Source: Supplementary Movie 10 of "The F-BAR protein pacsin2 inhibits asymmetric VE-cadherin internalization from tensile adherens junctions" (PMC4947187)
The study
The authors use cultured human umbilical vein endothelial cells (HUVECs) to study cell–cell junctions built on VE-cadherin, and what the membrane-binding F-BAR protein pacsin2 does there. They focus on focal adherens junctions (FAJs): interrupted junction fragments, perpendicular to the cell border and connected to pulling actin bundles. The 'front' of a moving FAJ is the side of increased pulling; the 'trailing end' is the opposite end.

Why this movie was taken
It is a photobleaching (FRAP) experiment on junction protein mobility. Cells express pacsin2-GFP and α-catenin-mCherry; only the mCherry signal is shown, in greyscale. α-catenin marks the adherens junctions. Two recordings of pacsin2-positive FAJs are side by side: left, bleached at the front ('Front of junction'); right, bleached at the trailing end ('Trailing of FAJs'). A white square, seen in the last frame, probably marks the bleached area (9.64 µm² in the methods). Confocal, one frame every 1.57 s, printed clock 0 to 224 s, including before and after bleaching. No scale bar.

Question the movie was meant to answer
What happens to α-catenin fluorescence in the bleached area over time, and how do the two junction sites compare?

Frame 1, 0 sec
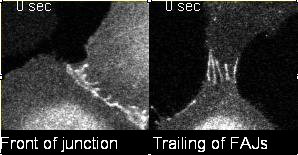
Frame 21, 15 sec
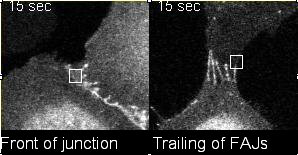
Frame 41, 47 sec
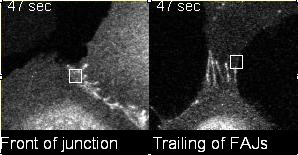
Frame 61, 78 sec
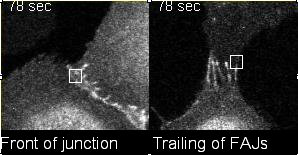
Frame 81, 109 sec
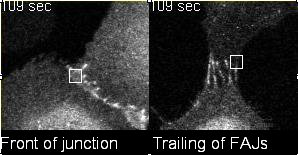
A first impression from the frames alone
The bleached adhesion moves or shortens toward its bleached end, which questions its 'trailing' label. Seen: the lower end of the unbleached part retracts toward the upper cell by more than 1 µm, and from about 141 s signal creeps into the lower edge of the square, while the leftmost streaks move the other way. By the background definition, the front is the side of increased pulling. Inference: if the remnant is pulled upward, the bleached upper end would be this adhesion's front at that time, and the poor recovery would need another explanation, such as its position on a thin free edge with little cytosol. Alternatively, the lower end is disassembling while the bleached part stays anchored, or polarity changed during the recording. Because the bleached half is dark, its own motion is hidden.

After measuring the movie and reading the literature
One bleached adhesion shortens as its neighbours descend
In one bridge between two blood-vessel cells, the lower tip of the single bleached adhesion moves up towards its bleached end while the lower ends of the four other strands move down; the bleach edge moves much less than the tip, so this adhesion shortens rather than moving as a whole, and the movie cannot show that its 'trailing end' label is wrong.

The tests that would settle this adhesion's polarity, pacsin2 over time and actin or myosin, are not in the movie. What follows concerns one bleached streak in one bridge.

The right recording shows a narrow bridge between two endothelial cells crossed by five streak-like adhesions. The outermost was bleached over its upper half, which the authors call the trailing end. The first reader saw the unbleached lower end rise towards the bleached half and asked whether the label is wrong.

The rise is real. A bright spot at the lower tip moves 5.5 px upward, about 1.4 or 2.3 µm depending on which scale is trusted. The lower ends of the four other streaks go down by 7 to 10 px, one of them noisily, and the upper cell does not drift vertically. One detail needs correcting: signal at the square's lower edge is present from the start and peaks near 168 s.

Rising of one end is not movement of the whole. The border between bleached and unbleached parts is a mark on the streak. It rose about 2 px, whereas an image shifted by the tip's distance would have shown about 5. The adhesion therefore shortens. How is open. Contraction of the whole streak towards a fixed top predicts just such a 2 px rise, and dimming without any movement gives up to 1.6 px. The unbleached part loses about a quarter more signal than its surroundings, which favours dismantling from below, but exchange with bleached molecules could do the same, and the tip spot stays bright. These data do not choose between contraction and dismantling.

For the label, the evidence is mixed. For it: pacsin2-GFP belongs to the upper cell, and four of four neighbours' lower ends move towards the lower cell. Against it: this streak's supposed front moves towards its supposed trailing end, an upper fragment of a neighbour also moves up, and pacsin2 at this streak is faint by eye. The label appears to rest on pacsin2, not motion. Entry of unbleached protein from below would raise recovery, so it cannot explain the poor recovery.

Oppositely moving neighbouring tips were measured in one of five other movies (Movie 11); the other four were not tracked. The text passages and Figs 6, 9f and 10 mention neither behaviour. The nearest paper opened describes rapid appearance and loss of such junctions with border retraction; VE-cadherin pulled both ways across one interface is also known. This is a modest, well-measured case, useful as a caution about one example recording.

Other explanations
1. Whole streak pulled upward, bleached end is the true front. For: tip up, bleach edge slightly up, S4 upper dot up. Against: the edge moves about a third to two fifths as far as the tip, falls back after 168 s, and dimming without movement can mimic up to 1.6 px. About 10%.

2. Within shortening: contraction with the upper part fixed, against dismantling from below. Roughly equal, not separable here (about 40% each). Contraction could itself mean that the upper cell pulls, so it leaves the reader's polarity question open.

3. Tip spot is a separate fragment or vesicle sliding along the strand. For: a dimmer stretch lies between it and the band near the square. Cannot be excluded; about 7%.

4. Drift, focus or acquisition bleaching. Against: tracked spot that does not fade relative to cytosol, four neighbour ends moving the other way, no vertical drift of the upper cell. About 3%.

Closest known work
Nearest: PMC2845098 (opened, passages). Discontinuous endothelial junctions appear and disappear within minutes, with retraction of one border relative to the other, and depend on tension. Same: minute-scale remodelling of perpendicular junctions with border movement. Left as new: one streak whose tip retracts against four neighbours, with a bleach mark showing that it shortens.
PMC3946293 (opened, passages): VE-cadherin complexes are pulled by both cells and trans-endocytosed in both directions. Same: opposite movement at one interface. Differs: vesicles, not a streak's end.
PMC8110786 (opened, passages): PACSIN2 at the rear of asymmetric junctions in follower cells. Same polarity framework; no opposed neighbours in passages read.
PMC4457789 (abstract opening only): opposed stresses from two cells on one contact.
PMC4947187: the source.

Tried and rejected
First boundary fit failed in early bins because the outline covers rows 67-68, and its synthetic control returned no value; redone with known shifts and with dimming and contraction controls. The contraction control went against my first preference for dismantling from below, which I withdrew. The stationary bright band near y 70 is no longer used as evidence, since it touches the outline.
Ridge x positions inside the square were corrupted by the outline. Phase correlation of the lower field is affected by real cell movement.
In Movie 11 the bright reference dot's track jumped and was discarded; the dot at x about 307 was unstable, and another dot drifted down 2.6 px. Movie 5 kymograph windows mix junctions and were not scored.
Pre-bleach motion could not be tested: 6 s would show about 0.15 px.

